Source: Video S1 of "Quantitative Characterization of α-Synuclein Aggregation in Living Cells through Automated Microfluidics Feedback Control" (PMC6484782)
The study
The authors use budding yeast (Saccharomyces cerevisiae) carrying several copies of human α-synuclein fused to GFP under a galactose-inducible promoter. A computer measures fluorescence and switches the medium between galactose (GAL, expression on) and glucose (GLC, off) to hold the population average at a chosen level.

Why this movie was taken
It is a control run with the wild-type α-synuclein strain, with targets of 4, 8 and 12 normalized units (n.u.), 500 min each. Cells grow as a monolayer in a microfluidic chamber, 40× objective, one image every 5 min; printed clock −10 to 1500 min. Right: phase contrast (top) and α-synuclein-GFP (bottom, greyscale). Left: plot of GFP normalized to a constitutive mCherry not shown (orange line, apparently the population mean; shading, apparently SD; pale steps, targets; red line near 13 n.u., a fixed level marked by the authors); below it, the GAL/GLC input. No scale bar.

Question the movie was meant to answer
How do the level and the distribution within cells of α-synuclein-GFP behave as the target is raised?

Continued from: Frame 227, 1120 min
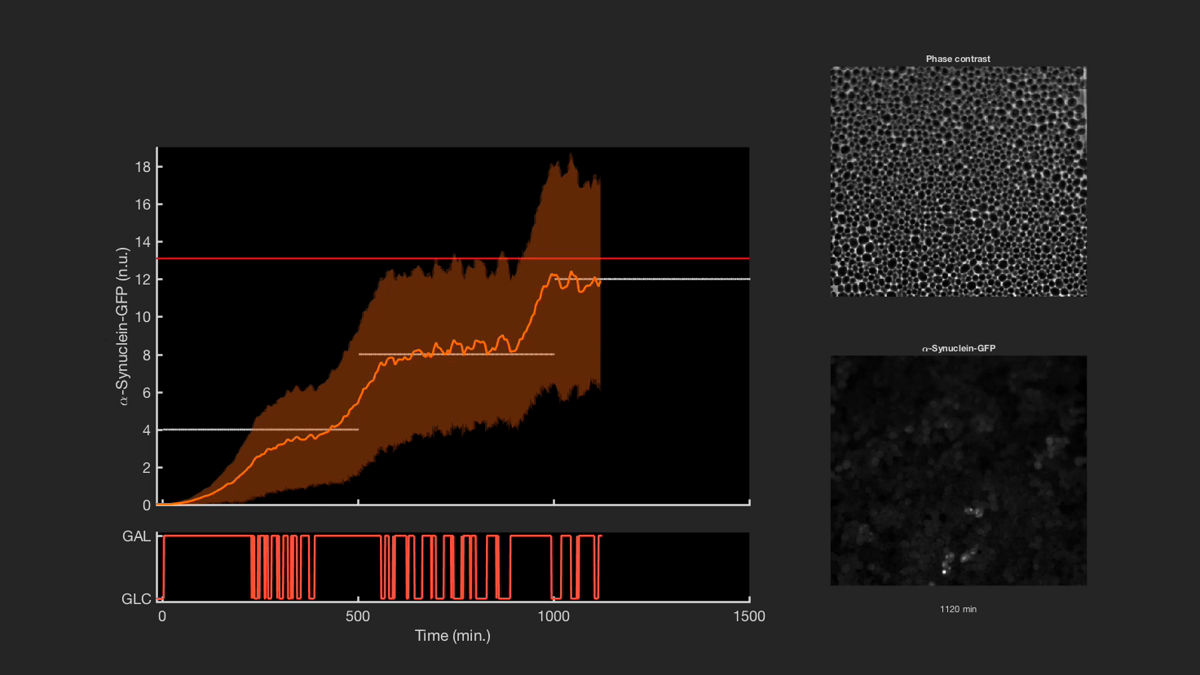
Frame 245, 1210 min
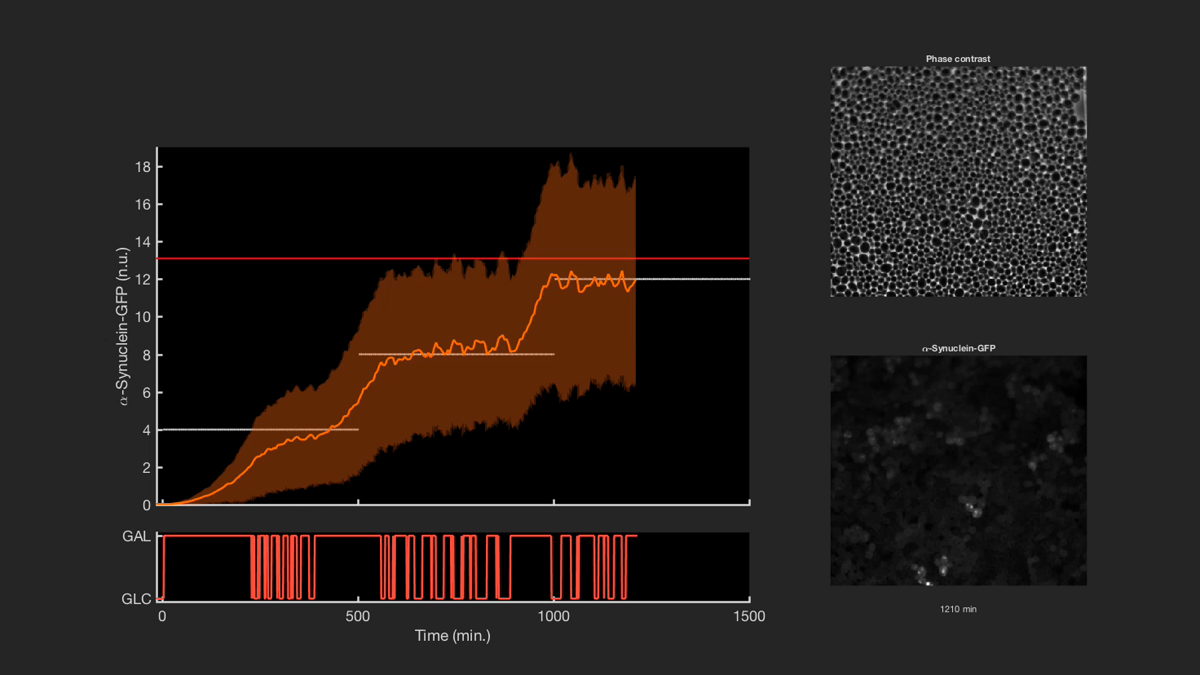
The cells hold the third plateau, with pulsed α-synuclein synthesis balancing loss. The mean cycles between about 11.3 and 12.4 n.u. and stands near 12.0, rising under galactose that returned just before 1190 min. Glucose pulses come closer together than around 1000-1060 min. The sharpest fall, about 7% in roughly 15 min near 1175-1190 min, is about twice what dilution would give, since the sheet now expands by only about one doubling in 300 min or more. The sheet shows no faster expansion in glucose, so added degradation, a shifting mCherry reference or changing cell sampling are likelier contributors; the movie cannot separate them.

The SD stays near 5.5 n.u. without widening, so high expressers do not run away from the population. Most cells remain diffuse, while the bright clusters keep compact foci, which thus persist through several glucose pulses. One cluster has moved to the field margin, probably pushed along in the packed sheet. Elsewhere, moderately bright groups on the upper side stand out more, and some of their cells now show small compact points. Spots clearly brighter than the surrounding cell have roughly doubled since about 930 min, so focus formation is beginning to reach beyond the first lineage.

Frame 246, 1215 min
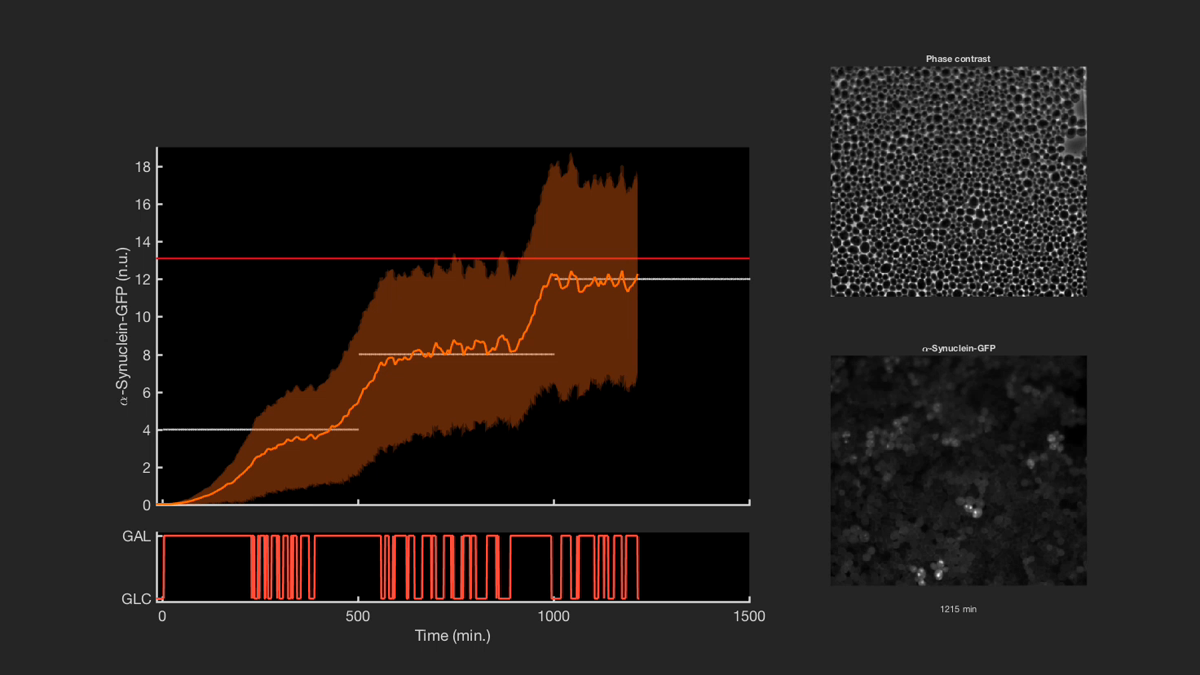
The cells are at the top of another induction cycle: α-synuclein-GFP edges up from about 12.0 to 12.2 n.u., and the controller switches the medium back to glucose at the end of this interval. It is too early to see repression, since existing mRNA and maturing GFP should carry synthesis briefly past the switch.

Most cells look brighter, but the mean has barely risen. The very bright spot at the lower margin has gone from view, so the display has probably rescaled around the remaining cells. The bright clusters otherwise stay in place and keep compact foci, while their neighbours remain diffuse.

A small group of cells has also vanished from the upper side edge, leaving bare ground that is dark in GFP. Loss within 5 min fits cells being squeezed or washed out of the packed sheet better than death in place. Such turnover makes changing cell sampling a real contributor to small ripples in the mean.

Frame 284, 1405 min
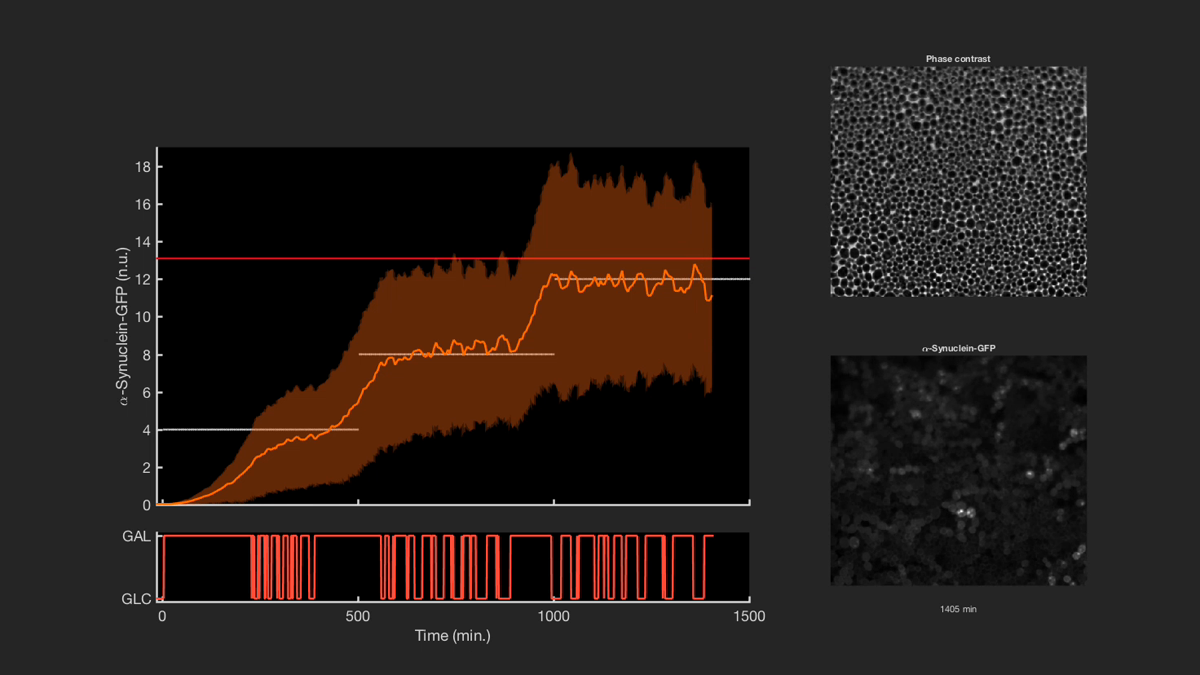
The cells still balance pulsed α-synuclein synthesis against loss around 12 n.u., but the cycles have lengthened and the swings have grown. With galactose phases of about 40-50 min, the mean climbs to about 12.8 near 1360 min. A glucose phase of about 30 min then takes it to about 10.9 before it turns up again, some 10-15 min after galactose returns. That fall of nearly 15% in about 35 min is too steep for dilution alone: the packed sheet now expands at no more than about one doubling in 600 min, which predicts less than 5%. Faster degradation, a shifting mCherry reference or loss of bright cells could make up the rest, and division out of the plane would be missed.

The packed sheet refills the bare edge, while the bright clusters at the lower and side margins move out of view, pushed or flowing outward. Their departure may contribute to the SD easing to about 5 n.u. In the central cluster the same two focus-bearing cells stay put through several glucose pulses, while moderately bright, mostly diffuse cells gather beside them. These may be daughters that inherited little aggregated protein, or simply neighbours.

More cells in the upper part of the sheet now show compact points, so foci are spreading gradually at this dose, although most cells remain diffuse.

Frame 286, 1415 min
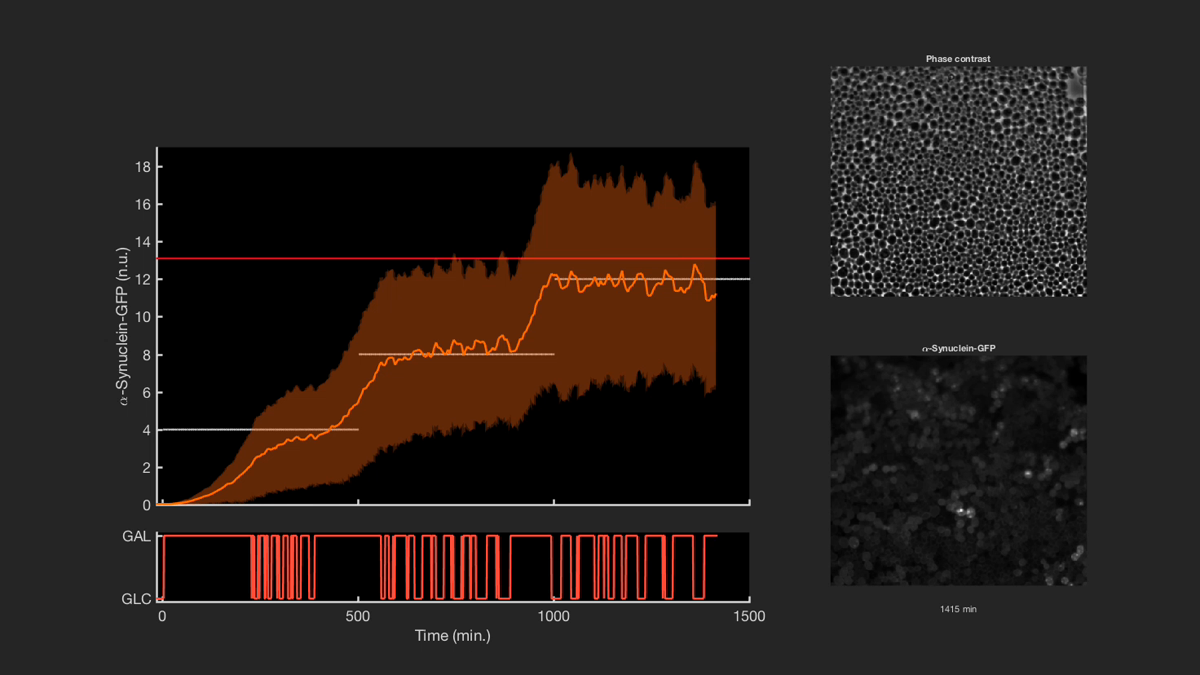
The cells are only slowly recovering from the last glucose phase. Galactose has been back for about 30 min, yet the mean has stalled near 11.0-11.2 n.u. and only edges up at the end. Synthesis therefore barely exceeds loss so far; probably transcription has resumed but new α-synuclein-GFP is still being translated and maturing. The upturn 10-15 min after the switch marked only the trough. The SD stays near 5 n.u.

A small group of cells disappears from the upper side edge within the last 5 min, leaving bare ground that is also dark in GFP. This is the same margin that lost cells near 1215 min and then refilled, which supports repeated squeezing out or washing away of the packed sheet rather than α-synuclein toxicity, since the lost cells were not notably bright.

The central cluster keeps its compact foci in place, while most other cells remain diffuse.

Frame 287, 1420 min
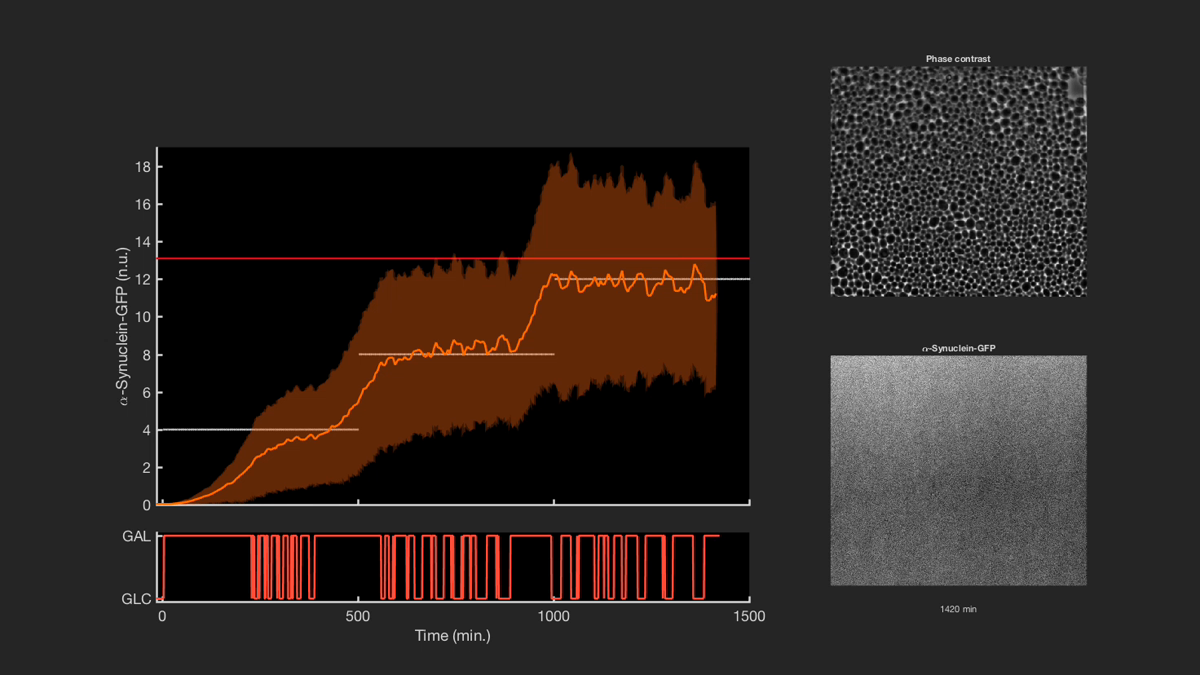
The cells have probably not changed in any way that matters over these 5 min; what is missing is the α-synuclein measurement. The GFP image has become camera noise over a smooth shading, with no cell outlines, rims or foci, while the phase image still shows an intact, packed sheet. Glucose repression or degradation could not erase an established pool of protein from every cell in 5 min, and the medium is still galactose. Abrupt death or lysis would also disturb the sheet. Failed GFP excitation, for example a lamp or shutter fault, is the likelier explanation.

The plotted mean does not visibly advance beyond about 11.2 n.u., so whether synthesis is now outpacing loss cannot be judged. With galactose still on, α-synuclein is probably continuing its slow recovery. The cells are as sharp and as dark in phase as before, so neither swelling nor a focus change accompanies the failure, and the bare upper side edge has not refilled. The fate of the central cluster's foci is unknown here.

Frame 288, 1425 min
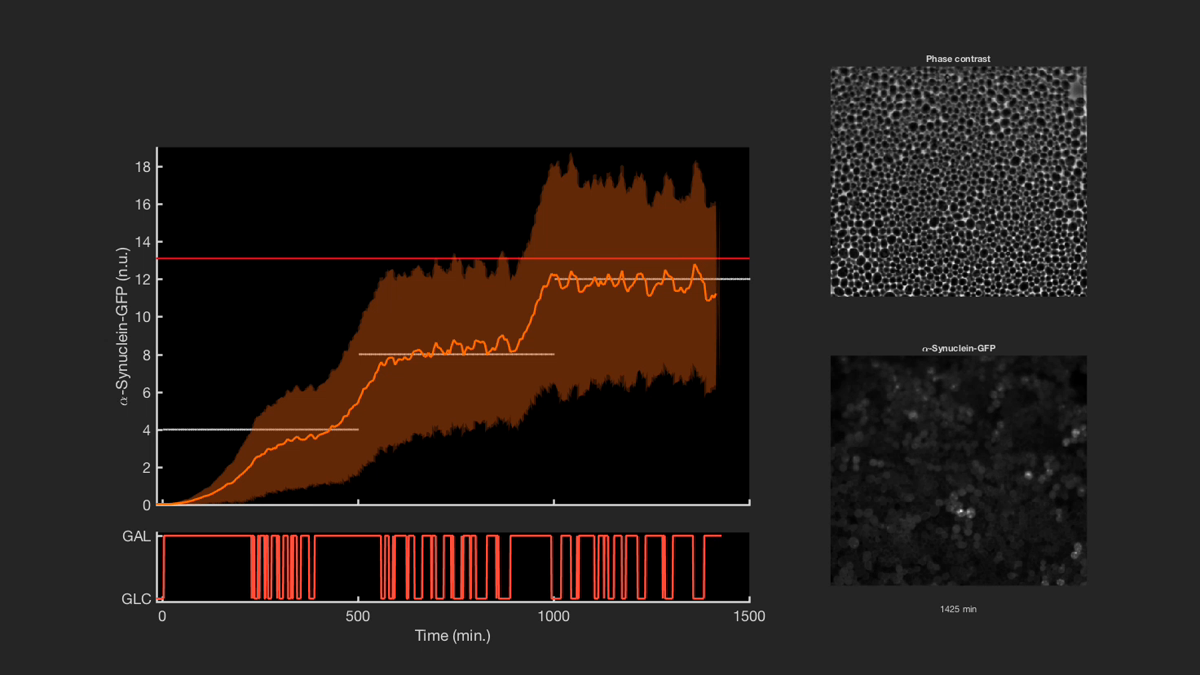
The cells carried their α-synuclein-GFP through the blank interval essentially intact. Bright clusters and diffuse neighbours reappear in a familiar pattern. A pool lost by repression or degradation could not be rebuilt in 5 min, since GFP must be made and mature, so this strongly supports a failed GFP exposure at 1420 min.

The central cluster still holds compact foci, so they outlasted the gap, while most cells remain diffuse even though galactose has now been on for about 40 min. Bright cells also persist near the side margin.

A thin, separate sliver of SD, similar in range to before, returns after the missing time point, but the mean line does not visibly extend past about 11.2 n.u. Synthesis has probably continued, yet its lead over loss cannot be judged. The bare upper side edge remains open.

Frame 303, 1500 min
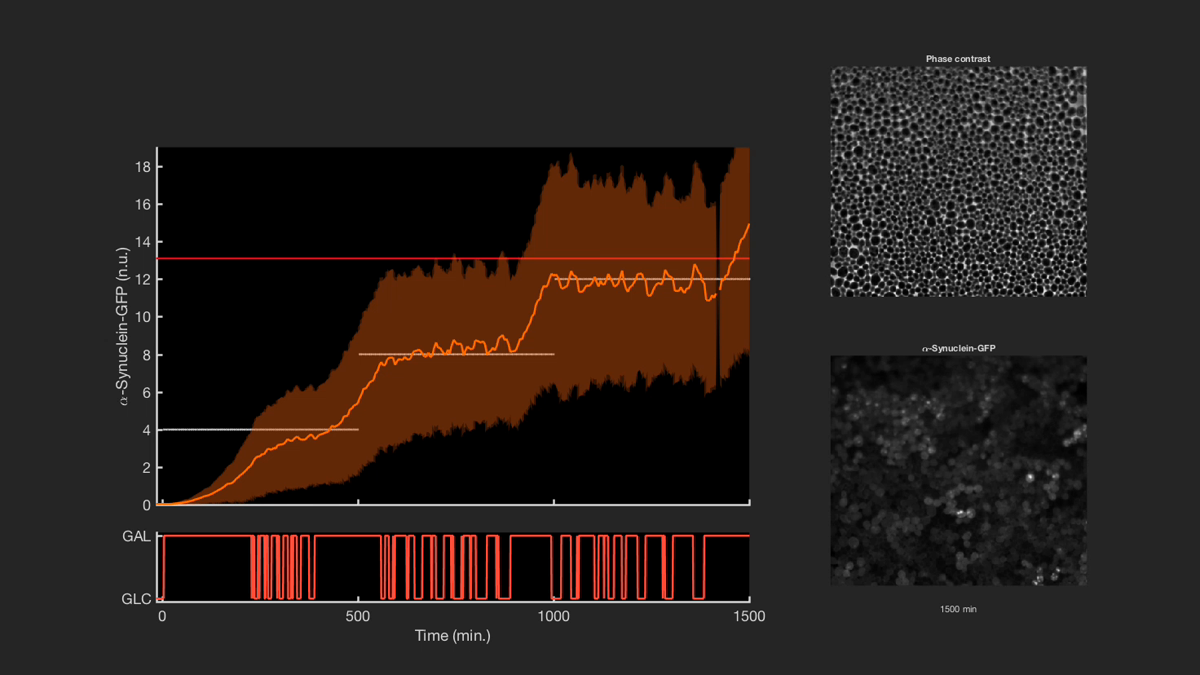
The cells have escaped control and gone into sustained induction. Under uninterrupted galactose since about 1385 min, mean α-synuclein-GFP rises from about 11.5 n.u. after the gap, passes 12 near 1435 min and 13 near 1460, and reaches about 15. The slope, roughly 0.05 n.u./min, resembles the third induction, so the GAL system remained primed. Loss by dilution should now be small, since the packed sheet shows almost no measurable in-plane expansion. With no higher target to anticipate, the missing measurement probably upset the controller; the cells themselves need not have changed.

The SD's lower edge climbs from about 6.5 to 8, so the rise is broad. SD is now near 45% of the mean, with its upper edge off scale.

With the mean above the 13 line for the first time, a patch of upper cells brightens and shows many small compact points. Foci were already spreading at lower means, and spots brighter than their own cell rise further, by roughly a third or more since 1425 min. Most cells stay diffuse, arguing against a sharp switch at 13, but foci may lag. The two central focus-bearing cells persist beside a growing chain of dimmer cells, and the sheet largely refills its bare edge, so cells still shift outward even as expansion slows.

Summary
Galactose switches on Gal4-driven α-synuclein-GFP synthesis, glucose represses it, and dilution by growth plausibly removes most of the protein early on. Sparse cells, near basal at −10 min, began visible induction by about 60 min and then accelerated, as expected from Gal3/Gal2 feedback. Glucose pulses from about 225 min slowed the rise, and the mean rippled near 3.5 n.u. before passing 4 around 430 min. Long galactose phases from about 390 and 890 min drove two further inductions without a new lag. Their plateaus lay near 8-9 n.u. (about 630-900 min) and 11-12.8 (about 995-1415 min). Growth filled the field by about 850 min; the packed sheet then expanded ever more slowly and repeatedly lost and refilled cells at one edge. The GFP image failed at 1420 min but the cells kept their protein. Galactose then stayed on, probably because the controller was upset, and the mean reached about 15 by 1500 min. Most cells stayed diffuse, while a growing minority carried compact foci.

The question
The movie answers the level clearly and the distribution within cells only partly. Mean α-synuclein-GFP followed each step: about 4 n.u. at 440 min, 8-9 by 930 and around 12 until 1415, although control failed at the end. SD grew, but fell from roughly 72% of the mean at 440 min to 45% at 1405. Inside cells, dim isolated cells at 250-440 min showed a clear rim, while brighter ones looked diffuse. Compact foci appeared from about 480 min in the brightest lineage, when the mean was only about 5 n.u. They stayed rare at 930 min, spread slowly to other cells on the 12 n.u. plateau, and were most numerous at 1500. Rim first and foci later is the order described for wild-type α-synuclein in yeast (PMC4014446). The line near 13 is probably the authors' aggregation threshold for this strain: in the companion A53T movie it sits near 7.4, the threshold given for that mutant. Resolution, display rescaling and the absence of per-cell data prevent the threshold being tested here.

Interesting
Expression looks heritable. Relatives matched in brightness (250-440 min), and a contiguous patch of cells stayed dark around 930 min. This could reflect copy loss or inherited GAL state. I am fairly sure of the pattern, not the cause. Test: sort bright and dark cells, regrow and reinduce them, and measure copy number.

Foci may be kept by old cells. The same two focus-bearing central cells persisted from 1120 to 1500 min while a chain of dimmer, mostly diffuse cells built up beside them. These could be daughters that received little aggregated protein, or neighbours. Confidence is low. Test: track lineages at higher magnification with membrane and Hsp104 markers, against expression-matched cells without foci.

Loss during glucose matches dilution at the second plateau but not later. Near 865-890 min the mean fell 9% in 26 min while the sheet expanded at one doubling in about 195 min, which predicts 9%. Near 1360-1395 it fell nearly 15% in about 35 min, while expansion had slowed to one doubling in 600 min or more, predicting under 5%. Crowding or the α-synuclein load may slow growth, and degradation may rise; but the mCherry reference may shift, and cells leaving the plane or the field would be missed. Confidence is moderate in the mismatch, low in its cause. Test: a glucose chase with growth tracking and separate GFP and mCherry traces, comparing proteasome- and vacuole-deficient strains.

